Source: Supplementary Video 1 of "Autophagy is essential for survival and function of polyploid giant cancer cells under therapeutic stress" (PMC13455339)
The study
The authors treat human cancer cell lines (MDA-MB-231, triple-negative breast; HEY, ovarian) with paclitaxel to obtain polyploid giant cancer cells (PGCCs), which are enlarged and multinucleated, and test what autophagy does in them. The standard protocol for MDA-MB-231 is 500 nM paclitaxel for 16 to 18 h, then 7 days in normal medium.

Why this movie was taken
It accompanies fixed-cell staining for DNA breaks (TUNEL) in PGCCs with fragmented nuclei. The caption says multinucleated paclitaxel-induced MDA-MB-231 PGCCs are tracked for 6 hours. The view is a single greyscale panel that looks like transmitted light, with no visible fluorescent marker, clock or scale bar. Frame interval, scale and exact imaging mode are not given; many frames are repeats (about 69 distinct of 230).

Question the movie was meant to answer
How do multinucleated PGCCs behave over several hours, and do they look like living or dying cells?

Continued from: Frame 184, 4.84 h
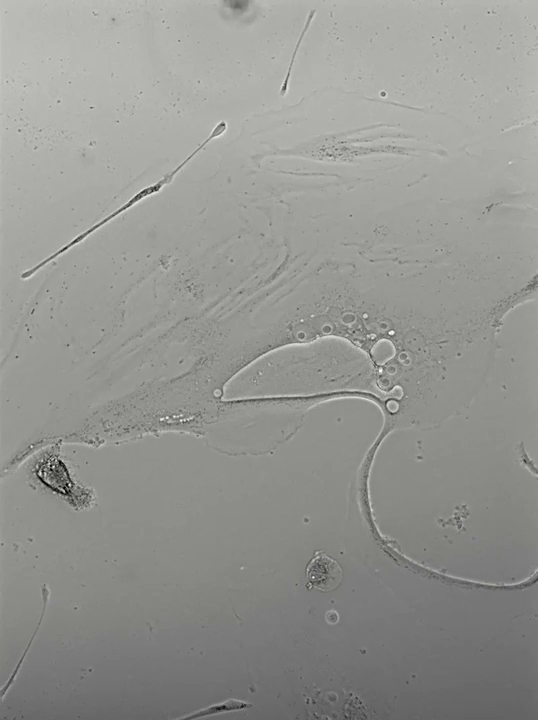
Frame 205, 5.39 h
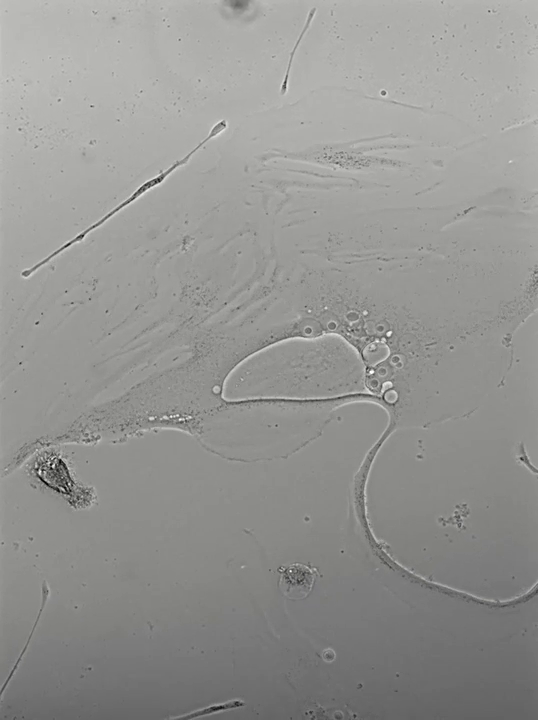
The giant cell keeps spreading at its margins while reshaping its internal compartments. The rounded lower lamella advances and widens through 5.39 h, and the droplet row next to it shifts farther toward the dead-looking cell, probably through cortical pulling or transport. The long tail bows farther out, as expected if its edge slides between anchored ends.

The huge space appears to be pinching off its end knob. The neck closes to a sharp V by 5.23 h as a neighbouring nucleus-like compartment presses down beside it, and by 5.39 h only a thin strip links knob and chamber, if anything does. Cytoplasm tightening around the neck probably drives this. Over the same time, droplets gather at the smaller neighbouring space, and by 5.39 h some lie over or inside it. The nucleus-like compartments stay smooth.

The granular body turns as it drifts, its granules passing from one side to the other and a clear cap lying opposite, which fits tumbling. Its sphere moves away. A faint line lies between them, but similar lines nearby touch neither, so loose fibres or the edges of the flat cell's thin lamella are likelier than a tether.

The shrunken cell stays spiky and continues to pale until about 5.1 h, with no engulfment.

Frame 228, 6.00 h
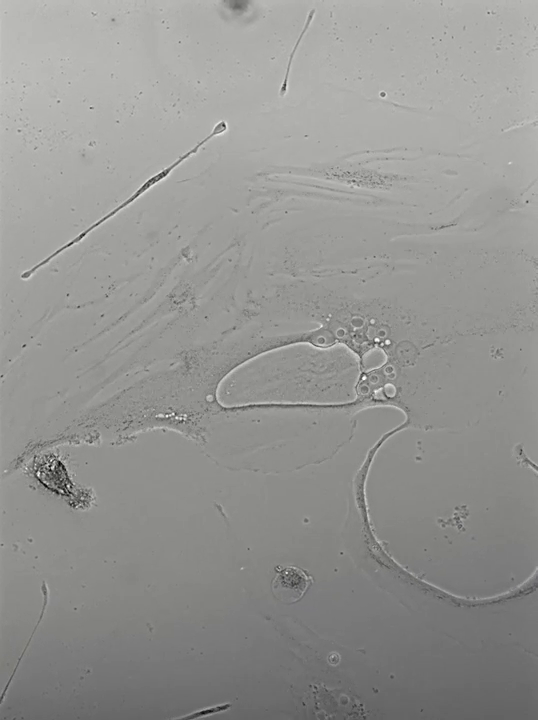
The giant cell ends the six hours still spread and remodelling. The huge space has lost its end knob by pinching it off. Its blunt corner recoils from about 5.5 h, a gap filled by cytoplasm and a nucleus-like compartment opens, and the bright knob stays behind as a separate, angular compartment pressed against the small round one. The main chamber stays intact. Division of this kind suits a membrane-bound vacuole, although cytoplasm could also bridge across a hole. The crest folds around an adjoining nucleus-like compartment, and a tapered ridge sharpens above it from 5.60 h, probably a tension fold or thin edge. The smaller space turns angular and clears of droplets by 5.71 h, so these probably lay over it rather than inside. The nucleus-like compartments stay smooth.

The lower lamella keeps advancing at close to its earlier pace but its rim fades, while the neighbouring margin becomes ragged, suggesting thinning beside local retraction. The arched edge swells into a hook as the tail stays anchored.

The shrunken cell remains clumped and paler than at its darkest, without being engulfed. The granular body shifts little and keeps its clear cap, and the flat cell at the lower border comes farther into view.

This giant thus behaves as a living cell despite many nucleus-like compartments, but the movie cannot show DNA breaks, autophagy or longer survival.

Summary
Paclitaxel stabilises microtubules, and from other work cells that leave mitosis in the drug can partition their genome into many small nuclei [PMC5717346]. Here one thinly spread giant cell, with about a dozen nucleus-like compartments beside a huge smooth-walled space, stayed adherent and mechanically active for six hours. Its lower edge repeatedly protruded and withdrew: it began to spread at about 1.2 h, a lip advanced from about 1.5 h, stalled by 2.35 h and withdrew between 2.7 and 3.0 h, and a broader lamella advanced steadily from 3.9 h to the end. Its far margin drew in toward the space between about 2.3 and 2.85 h, after which the long tail kept bowing outward. Actin assembly working against actomyosin pull probably drives these cycles. The space folded and lengthened, then pinched off a terminal knob (5.1 to 5.6 h) without bursting, ending with nearly its starting projected area. Droplets and nucleus-like compartments moved along its wall from one flank toward the other. A small tethered cell fared differently: round until about 2.1 h, it elongated, blebbed at 2.56 h, was dense, clumped and spiky by 3.4 h, then paled between 4.2 and 5.1 h, probably dead, without recovering by 6.0 h.

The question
The movie answers this partly. The giant cell behaves as a living cell: it keeps its adhesions, regrows a lamella after withdrawing one (2.96 and 4.18 h) and is still spread at 6.00 h. Its nucleus-like compartments stay smooth, with no obvious new fragmentation, and it neither blebs nor collapses. The small cell, which contracts and blebs between 2.27 and 2.96 h, shows what probable death looks like in the same field, making the contrast more convincing. Micronuclei formed in taxanes are known to suffer DNA damage [PMC5717346], so DNA-break staining in such a cell need not mean apoptosis. But this is essentially one well-seen giant, the compartments are not proven nuclei, and there is no viability, DNA-break or autophagy marker. Six hours cannot exclude later death or sublethal DNA damage.

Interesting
1. The huge space may be a giant vacuole or an opening through the thin cell. It deforms as one soft chamber, its granules travel with it rather than staying on the dish, and it divides at a neck, leaving a separate compartment at 6.00 h. I therefore favour a vacuole, with low to moderate confidence. Mammary epithelial cells can build one giant vacuole by a macropinocytosis-like route, though in detached cells with disrupted actin [PMC11542918]. Confocal sections with a membrane dye, a LAMP1 marker and extracellular dextran could separate these possibilities.

2. The nucleus-like compartments and droplets shift along the wall of the space, mostly together, from 0.00 to 6.00 h, although one droplet group splits off toward the lower edge by 3.41 h. Flow plus motor transport could position the many nuclei. The movement is clear; the mechanism is a guess. H2B and lipid or lysosome labels, with myosin or dynein inhibition, would test it.

3. The giant's edge reaches the dead-looking cell by about 4 h and remains beside it, but does not visibly engulf it, even as the dead-looking cell pales. This could be chance contact, slow clearance or poor recognition. Confidence is moderate for contact and low for any interaction. Annexin V with pH-sensitive labelling of the dying cell, followed for a day, would show uptake.

